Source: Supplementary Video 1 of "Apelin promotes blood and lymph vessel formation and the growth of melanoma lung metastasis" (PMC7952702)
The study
The authors examine the role of apelin, a secreted peptide ligand of the APJ receptor, in melanoma, using mouse B16 and human A375 melanoma lines stably transfected with an apelin vector or an empty control vector, in culture and in mice.

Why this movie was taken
It belongs to the 2D cell migration assay. Two panels side by side, labelled in the frames: left, B16-Mock (empty vector); right, B16-Ap (overexpressing murine apelin). From the labels and file order this should be the text's movie SM1A, with cells seeded at 90 cells/mm² on a collagen I surface; the file caption itself does not say so. Phase contrast, 10x objective, no fluorescent marker; cells kept at 37 °C and 5% CO2. One image every 10 min; the printed clock runs from 0 h to 68 h. Scale bar 100 µm.

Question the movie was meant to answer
How do the cells in each panel move over time, and does their motility differ between the control and apelin-overexpressing cells?

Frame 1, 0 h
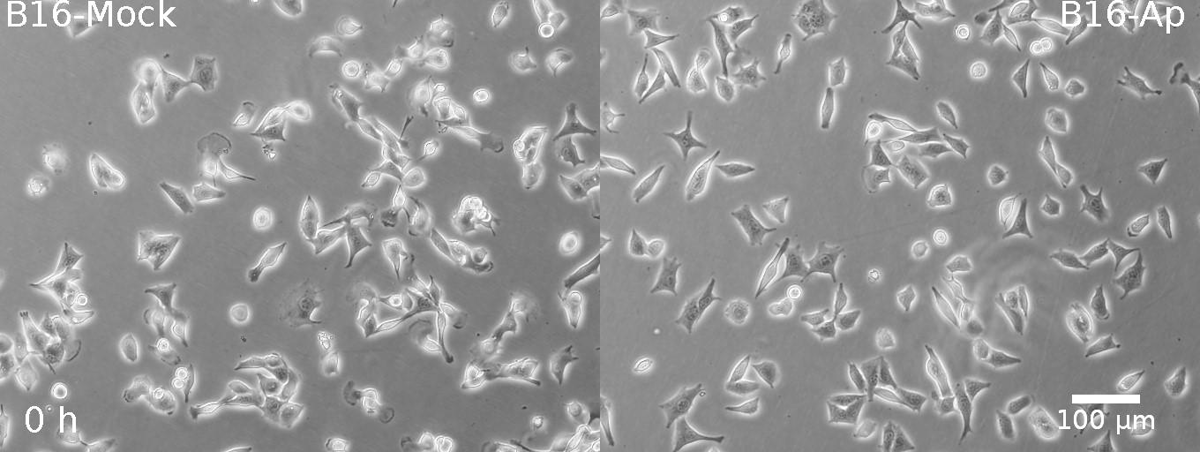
These are B16 mouse melanoma cells crawling on collagen I, which they grip mainly through integrins. In such cells, actin polymerisation pushes out a thin lamellipodium, new adhesions anchor it, and actomyosin contraction pulls the body and tail forward. The B16-Ap cells also secrete extra apelin, which can act on APJ, a G-protein-coupled receptor, on any cell that carries it, the secreting cell included. The experiment asks whether this changes how far and how fast the cells travel. Nothing here reports apelin or APJ directly, so motility is the readout.

At 0 h both populations have already attached and many cells have spread into spindles, triangles and stars, so the adhesion machinery is working in each. In the control, one cell near a small group has a broad, thin, ruffle-edged fan beside a bright, thick body, the form of a lamellipodium. Bright round cells in both panels are thick and weakly spread; they could be entering mitosis, still attaching, or dying, and one frame cannot separate these.

The control cells sit more in clumps, with more rounded cells among them, while the B16-Ap cells look somewhat more dispersed and spread. That may reflect uneven seeding as easily as apelin, and it says nothing yet about speed.

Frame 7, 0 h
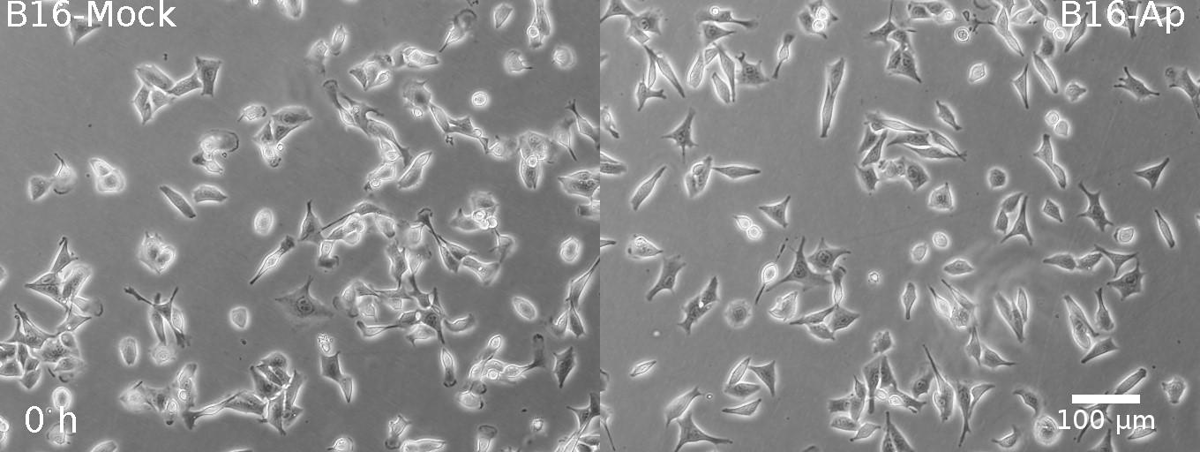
In this short opening interval (the clock still reads 0 h), the control cells remodel more visibly than the B16-Ap cells. In the central control group, cells push out dark-edged, ruffling fans, slide along one another and stretch into a thin-linked chain, while a flat neighbour below spreads into a star. Such rapid turnover of protrusions fits cycles of actin-driven extension and actomyosin retraction. Most B16-Ap cells keep nearly the same place and outline, implying steadier adhesion or less protrusive activity, although crowding differs and the interval is too short to credit apelin.

Both populations are also dividing, so some of the bright round cells noted earlier are mitotic. In B16-Ap, a spread polygonal cell rounds up and becomes a touching pair; an earlier pair flattens again as the daughters re-adhere. Control round cells at the left and right edges also become doublets. One isolated control cell stays round, its state unresolved.

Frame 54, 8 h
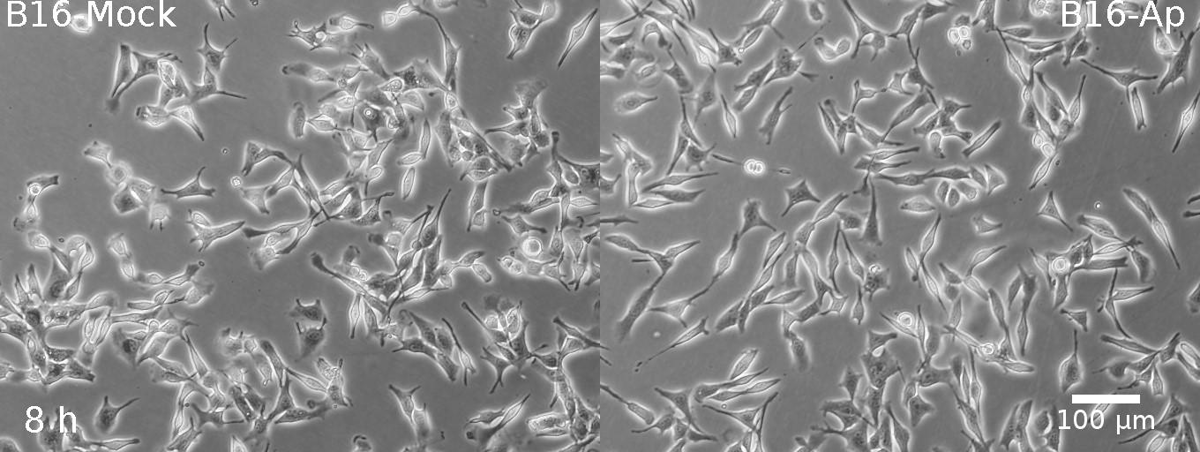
Both populations finish spreading and increase in number over these 8 h, but the control cells still exchange neighbours more. Near the centre of the control field, cells stretch on long, thin tails, link into chains, and by 8 h have packed into a bundle of spindles. Positions there are reshuffled at each step, as expected if protrusion and rear release keep cycling, and typical local movement is about 12 µm/h against about 6 µm/h in B16-Ap. In B16-Ap, most cells lengthen into slender spindles and fill the surface more evenly. Several move little; one long spindle near the right edge keeps almost the same place from about 3 h to 8 h. That supports steadier adhesion or weaker retraction, possibly through autocrine apelin–APJ signalling, though crowding and clonal differences remain alternatives.

Fewer control cells are round by 8 h. An isolated one stayed compact and stationary for about 7 h, too long for ordinary mitosis, then pushed out a ruffling fan before 8 h, so it was a late spreader. Paired cells show that division continues in B16-Ap, so filling of the surface is not migration alone.

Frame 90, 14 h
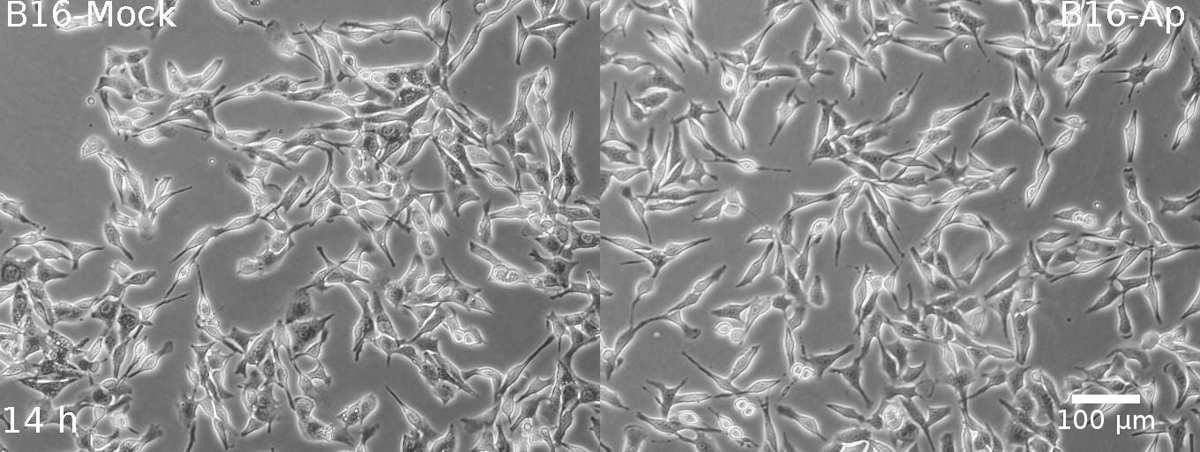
Over these 6 h the control cells turn separate islands into an open network of strands, while many B16-Ap cells lengthen in place. The control group at upper left sends elongated cells toward the central mass, and a bridge spans the gap by about 12 h. Gaps close there and open elsewhere, so cells are repeatedly breaking and remaking contacts, probably with continued protrusion and rear release, although proliferation also adds cells to the strands.

In B16-Ap, a forked cell near the left side and a string of spindles at upper right stay almost where they were, and central spindles come to radiate from a shared contact point. Local remodelling therefore continues with little net travel, consistent with slower tail release or stronger adhesion. Whether APJ signalling causes this cannot be read here.

Division does not separate the lines: a rounded control cell becomes a doublet between 12 and 13 h, and several B16-Ap pairs are present at 14 h.

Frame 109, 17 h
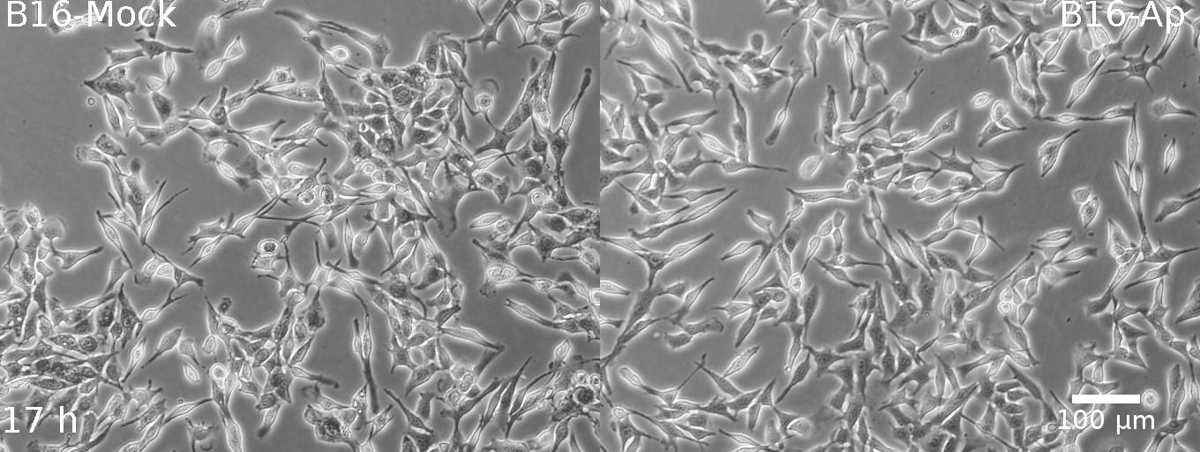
The control cells keep breaking and remaking contacts, and part of their network now packs tightly. The upper central mass changes from crossed spindles into a cobblestone patch of short polygonal cells, probably because crowding and cell-cell contact limit elongation. Below it, a few cells at the tip of a strand lose their link to it by about 16 h and form a small island; one is round by 17 h, possibly entering mitosis. Nearby, two broad, granular cells narrow and shift while spindles stretch into the gap, so spreading, retraction and protrusion run side by side.

B16-Ap cells are not immobile: an open ring of cells right of centre closes by about 17 h, and the central radiating group rearranges. The forked cell on the left and a star-shaped cell at upper right barely move, but they are a slow subset. Typical local movement is now alike in the two lines, at about 6 µm/h: the control has slowed from roughly 8–9 µm/h in the preceding hours, probably because its cells now contact one another more, while B16-Ap has held its pace. Successive rounded doublets appear, and the lower-left pairs flatten within about an hour, so division contributes to the filling.

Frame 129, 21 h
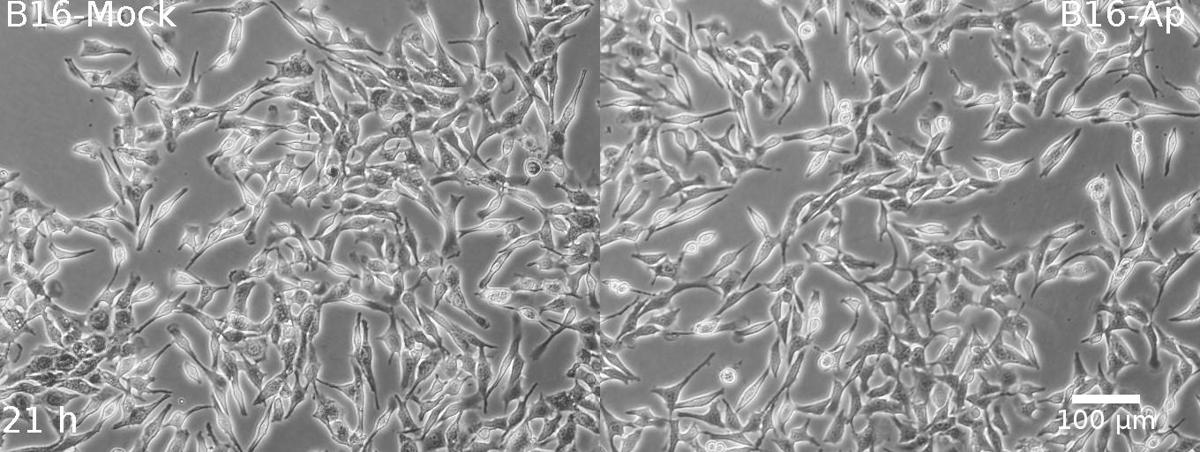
The control cells have slowed but still rearrange within the crowd: the upper cobblestone patch loosens from about 18 h, and by 21 h its cells are mostly elongated spindles. My earlier explanation that crowding limits elongation is therefore weakened, since the cells lengthened again without obvious thinning out. Below the patch, a broad, fan-shaped cell narrows as it pulls in its sides but keeps a wide leading end in the gap. Neighbours cross into that gap while spindles beneath extend up into it, probably by actin-driven protrusion and tail release. A thick, granular cell at its edge barely moves, so motility varies within the line.

B16-Ap cells also rearrange: central spindles align into a long arc, and the left group, including the previously stable forked cell, changes its arrangement. Two isolated spindles at upper right stay almost in place, yet typical local movement across the field, about 6 µm/h, is no slower than in the control. New rounded doublets by 21 h show continuing division; one lower-left cell stays round for over an hour, its fate unresolved.

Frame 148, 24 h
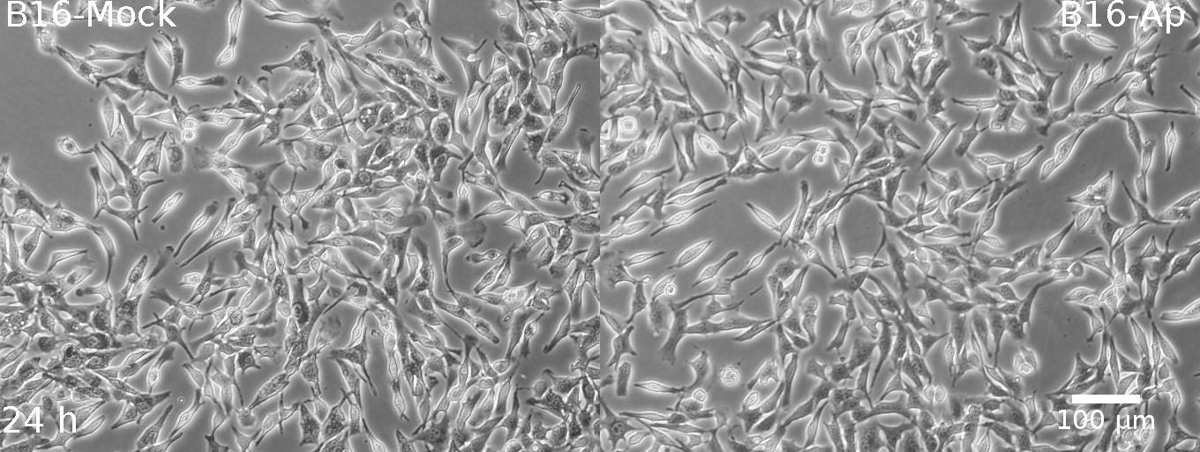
Both populations keep dividing and rearranging, and both close about 30% of their remaining open collagen: the uncovered share falls from about 19 to 13% in the control and from about 24 to 17% in B16-Ap. The open spaces in the lower centre and lower right of the control field fill with spindles by 24 h, and cells at its upper-left margin extend into bare collagen. Two control divisions contribute: beside a bright, granular cell, spread cells become round doublets, then flatten within about half an hour, probably by rebuilding integrin adhesions and actin protrusions. The granular cell hardly moves for all 3 h, so staying put is not unique to B16-Ap.

In B16-Ap, the largest gaps right of centre stay mostly open, and a spindle near the right edge remains almost in place. Yet cells in the left group broaden into flat fans, and typical local movement, about 6 µm/h, is slightly above the control's. A few stationary cells therefore do not make the line sedentary, and strong adhesion need not be invoked for it as a whole. The lower-left round cell is still round after 3 h, with a granular surface, too long for ordinary mitosis; it is probably arrested or unhealthy.

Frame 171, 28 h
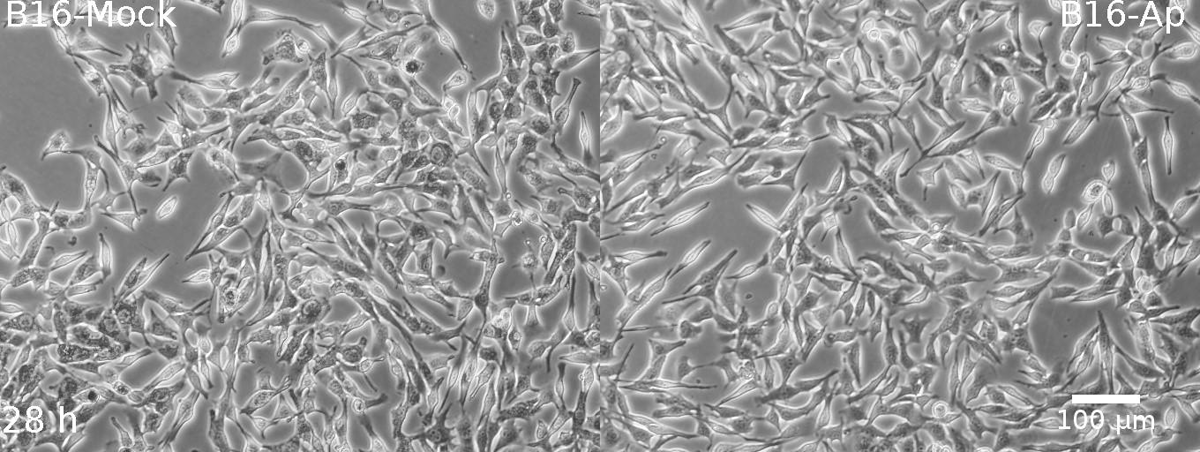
The control cells now align into streams rather than simply filling space. In the lower centre, crossed spindles turn into nearly parallel diagonal bundles by about 27 h, probably because crowded cells steer along one another's sides. A strand of cells bridges the bare gap beside them, but spaces near it remain or reopen, so pulling apart balances filling: the uncovered share of the field stays near 13%. The bright, granular body still hardly moves, and an isolated spindle in the left gap keeps its place.

B16-Ap cells start to occupy the gaps right of centre, which I described as mostly open, and their uncovered share falls from about 17 to 13%. Round cells appear near those gaps from about 25 h and spindles then extend inside, so division and protrusion probably both contribute. The lower-left gap narrows too, while the right-edge spindle stays put. The round lower-left cell stays round and granular for about 7 h in all, touched by neighbours, then crumples into a small, irregular body at about 28 h. It never divides or spreads, which supports degeneration.

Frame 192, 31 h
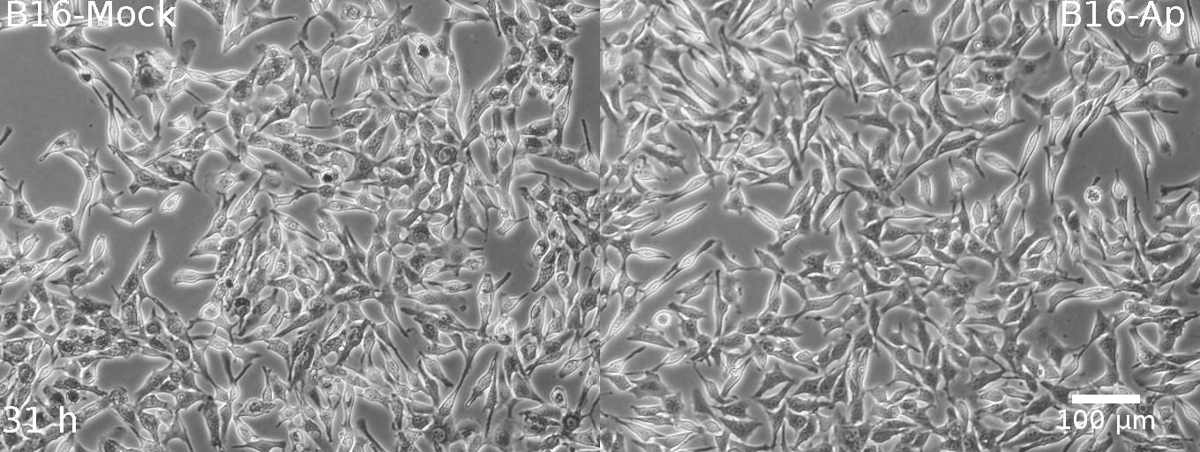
The control cells break one of their own bridges. At 28 h a vertical strand splits the gap at centre right. Spindles extend into its left half and largely fill it. By about 30 h, however, the strand parts: its upper cell draws back toward the left, its lower cell shortens downward, and the cells of the lower bridge retreat too. The right half stays open, lined by a compact chain of granular cells. Actomyosin tension probably exceeded cell-cell and cell-collagen adhesion, so contraction can open space as crawling fills it. The diagonal streams nearby lose some of their order, so that alignment was transient. A round cell becomes a doublet at about 29 h, while the bright, granular body still stays put.

B16-Ap cells mostly fill in: the gaps near the centre and at lower right narrow as spindles enter, although one left of centre persists. A round cell near the right side stays round for all 3 h, too long for ordinary mitosis; its fate is unresolved. Net filling now favours B16-Ap, with uncovered collagen down to about 9% against 12% in the control. Filling combines division with movement, but local movement is also a little faster in B16-Ap, at about 5–5.5 µm/h against 4.5–5 µm/h, despite the closer packing.

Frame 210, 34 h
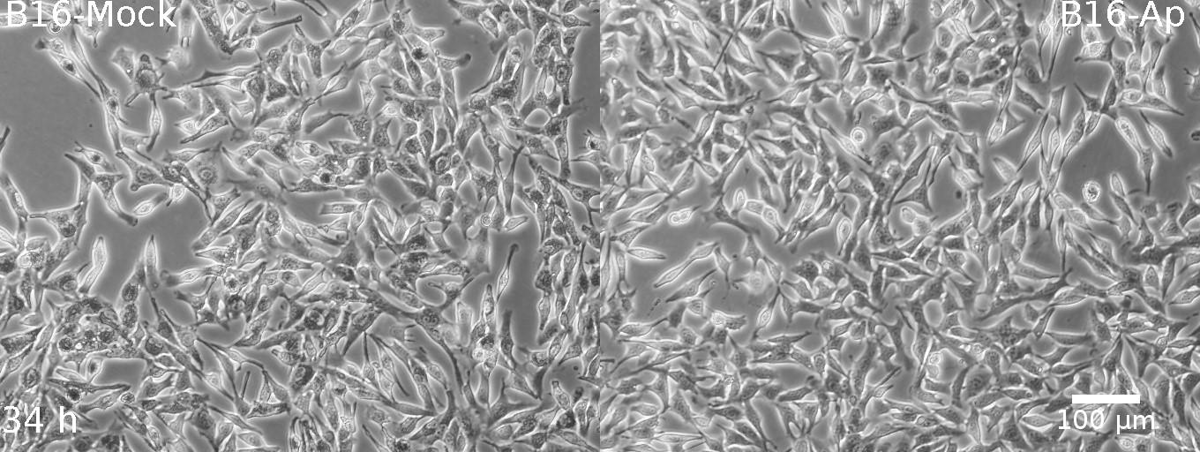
The B16-Ap cells at the right rearrange by holding onto one another more than by crossing bare collagen. Along the left side of the large gap there, a hanging spindle joins cells below at about 32 h, and by 33 h several spindles meet at one narrow point, tips together. They probably pull on each other there through adhesion and actomyosin tension. On the opposite side, two spindles keep their tips pointed into open collagen for 3 h yet barely advance, so free space alone does not make these cells travel. The round cell inside the gap is still round after about 6 h, with a granular surface; it is probably unhealthy, whereas other round cells come and go within about an hour, as expected of mitosis.

In the control, the centre-right gap closes above while opening below, and a slender spindle reaches up into it by 33–34 h. Protrusion and retraction thus relocate the space. Two spindles in the left gap hardly move, so stationary cells occur in both lines.

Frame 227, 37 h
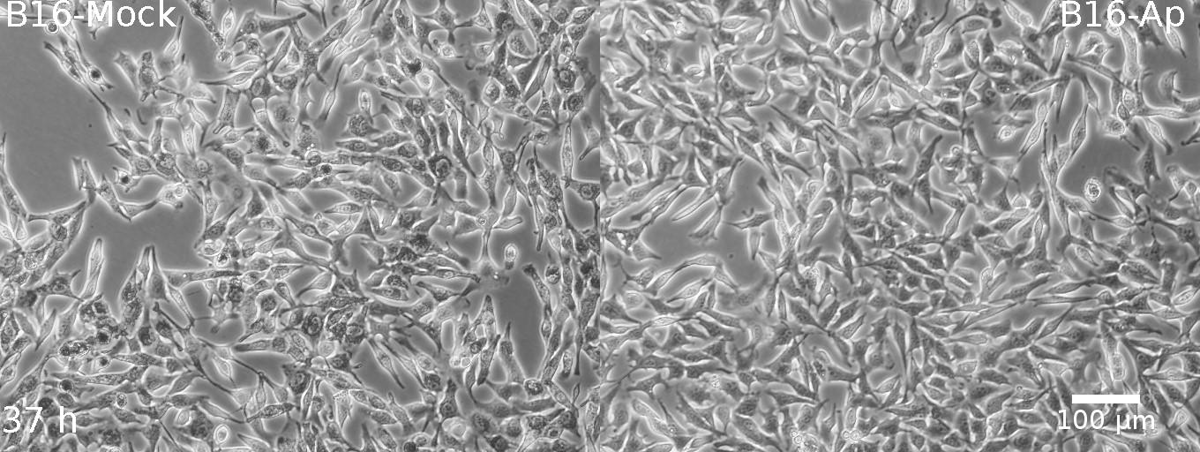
The B16-Ap cells narrow the large gap at the right by reshaping and making new contacts, with little crawling across it. The darker of the two spindles pointing into the gap loses its long tip and parts from its brighter neighbour by about 35 h. It then broadens into a star, while its body hardly moves. It has probably swapped tail-and-tip polarity for protrusions on several sides. Cells below extend up beside it, so the right bank advances, while the neighbour shortens and thickens against the upper bank. A doublet there at about 35 h flattens within roughly an hour, so division helps too. The tip-to-tip chain on the left bank persists, and the granular round cell is still round after about 9 h, which strengthens the view that it is unhealthy.

In the control, the slender spindle in the centre-right gap appears to retract into a bright oval by 36 h, while a process from the left crosses beneath it and shrinks the open space. The spindles in the left gap remain nearly stationary.

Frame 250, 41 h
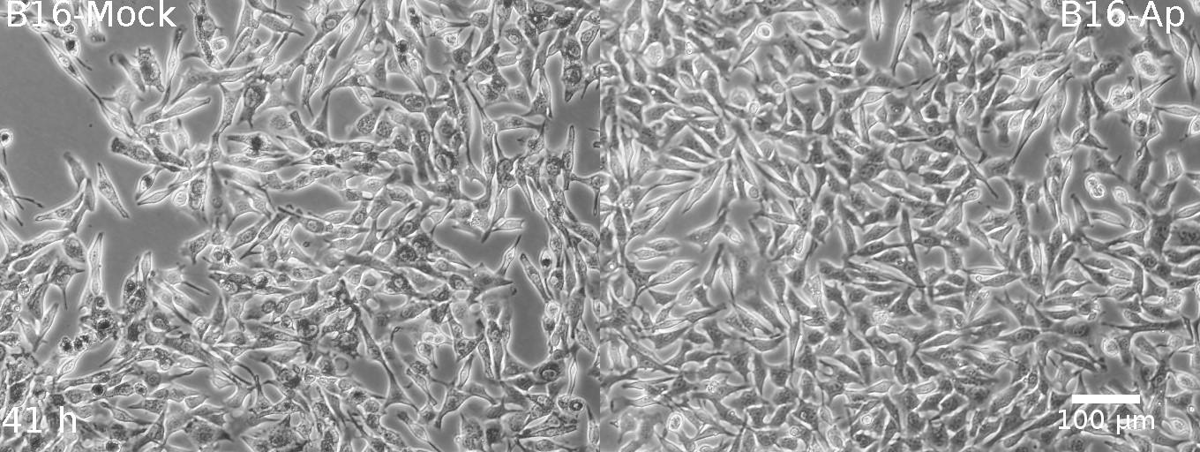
The control cells again break a bridge. The chain of cells between the upper-left bare area and the left gap parts at about 39–40 h. Its right-hand cells draw back toward the central mass and leave a spindle standing free, so the two spaces join, probably because contraction exceeds adhesion. Nearer the right, cells separate above the persistent centre-right gap, opening a new space, while the long-stationary spindle in the left gap still holds its place.

B16-Ap cells keep filling in. Left of centre, near-parallel spindles turn into a fan with their tips converging, probably through local contacts and traction. Two cells round up in the gap below at 38 h and have flattened again within about 40 min. At the right, the tip-to-tip chain lasts to about 40 h, then loosens as spindles cross into the shrinking gap.

My "unhealthy" label for the granular round cell is now less secure: it becomes two-lobed by 39 h and a distinct doublet by 41 h. That fits a badly delayed division, but neither half spreads, so fragmentation during cell death remains possible.

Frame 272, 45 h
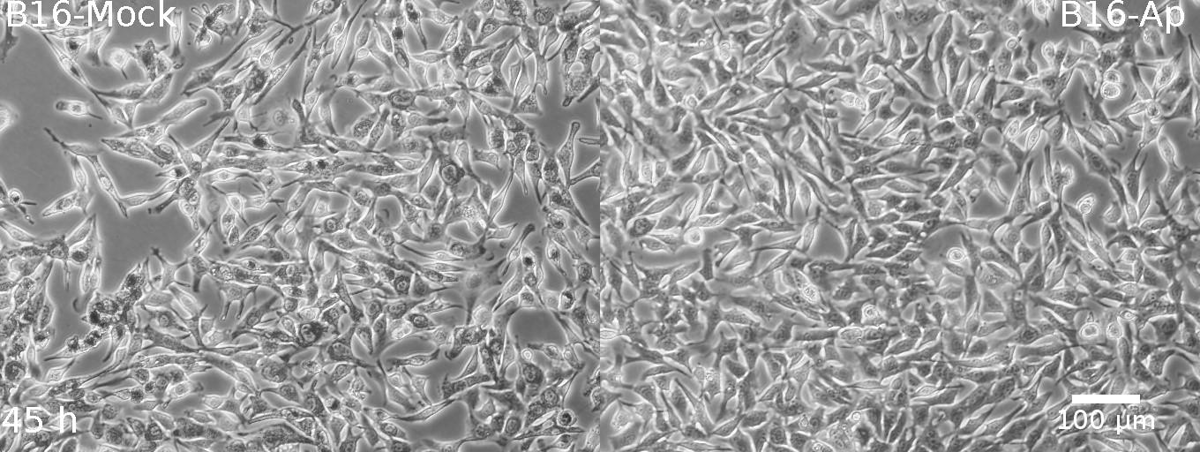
The B16-Ap cells now cover nearly the whole surface, leaving only about 1% of it open against about 10% in the control, yet they keep moving: typical local movement is about 7 µm/h, against about 4 µm/h in the less crowded control. They reshuffle their spaces as they go. Left of centre, the fan loses its convergent tips by about 42 h, and its spindles become crossed and near-parallel, so that shared contact was temporary. A triangular space appears near the centre by about 43–44 h. At the right, spindles fill part of the old gap while another opens just to its left, as neighbours crawl or pull apart.

The granular doublet there never yields two spreading daughters. It contracts into one smaller, irregular body by 45 h, which weakens my delayed-division reading and favours degeneration or failed cytokinesis.

In the control, spindles link up again around the left gap, partly restoring the broken boundary. Above them, a bright cell moves out into bare collagen, free of neighbours by about 43 h. Compact, dark, granule-laden cells gather at the lower left, probably rich in melanin. The centre-right space is recut into smaller, rounder holes, so protrusion and retraction persist in the slower line too.

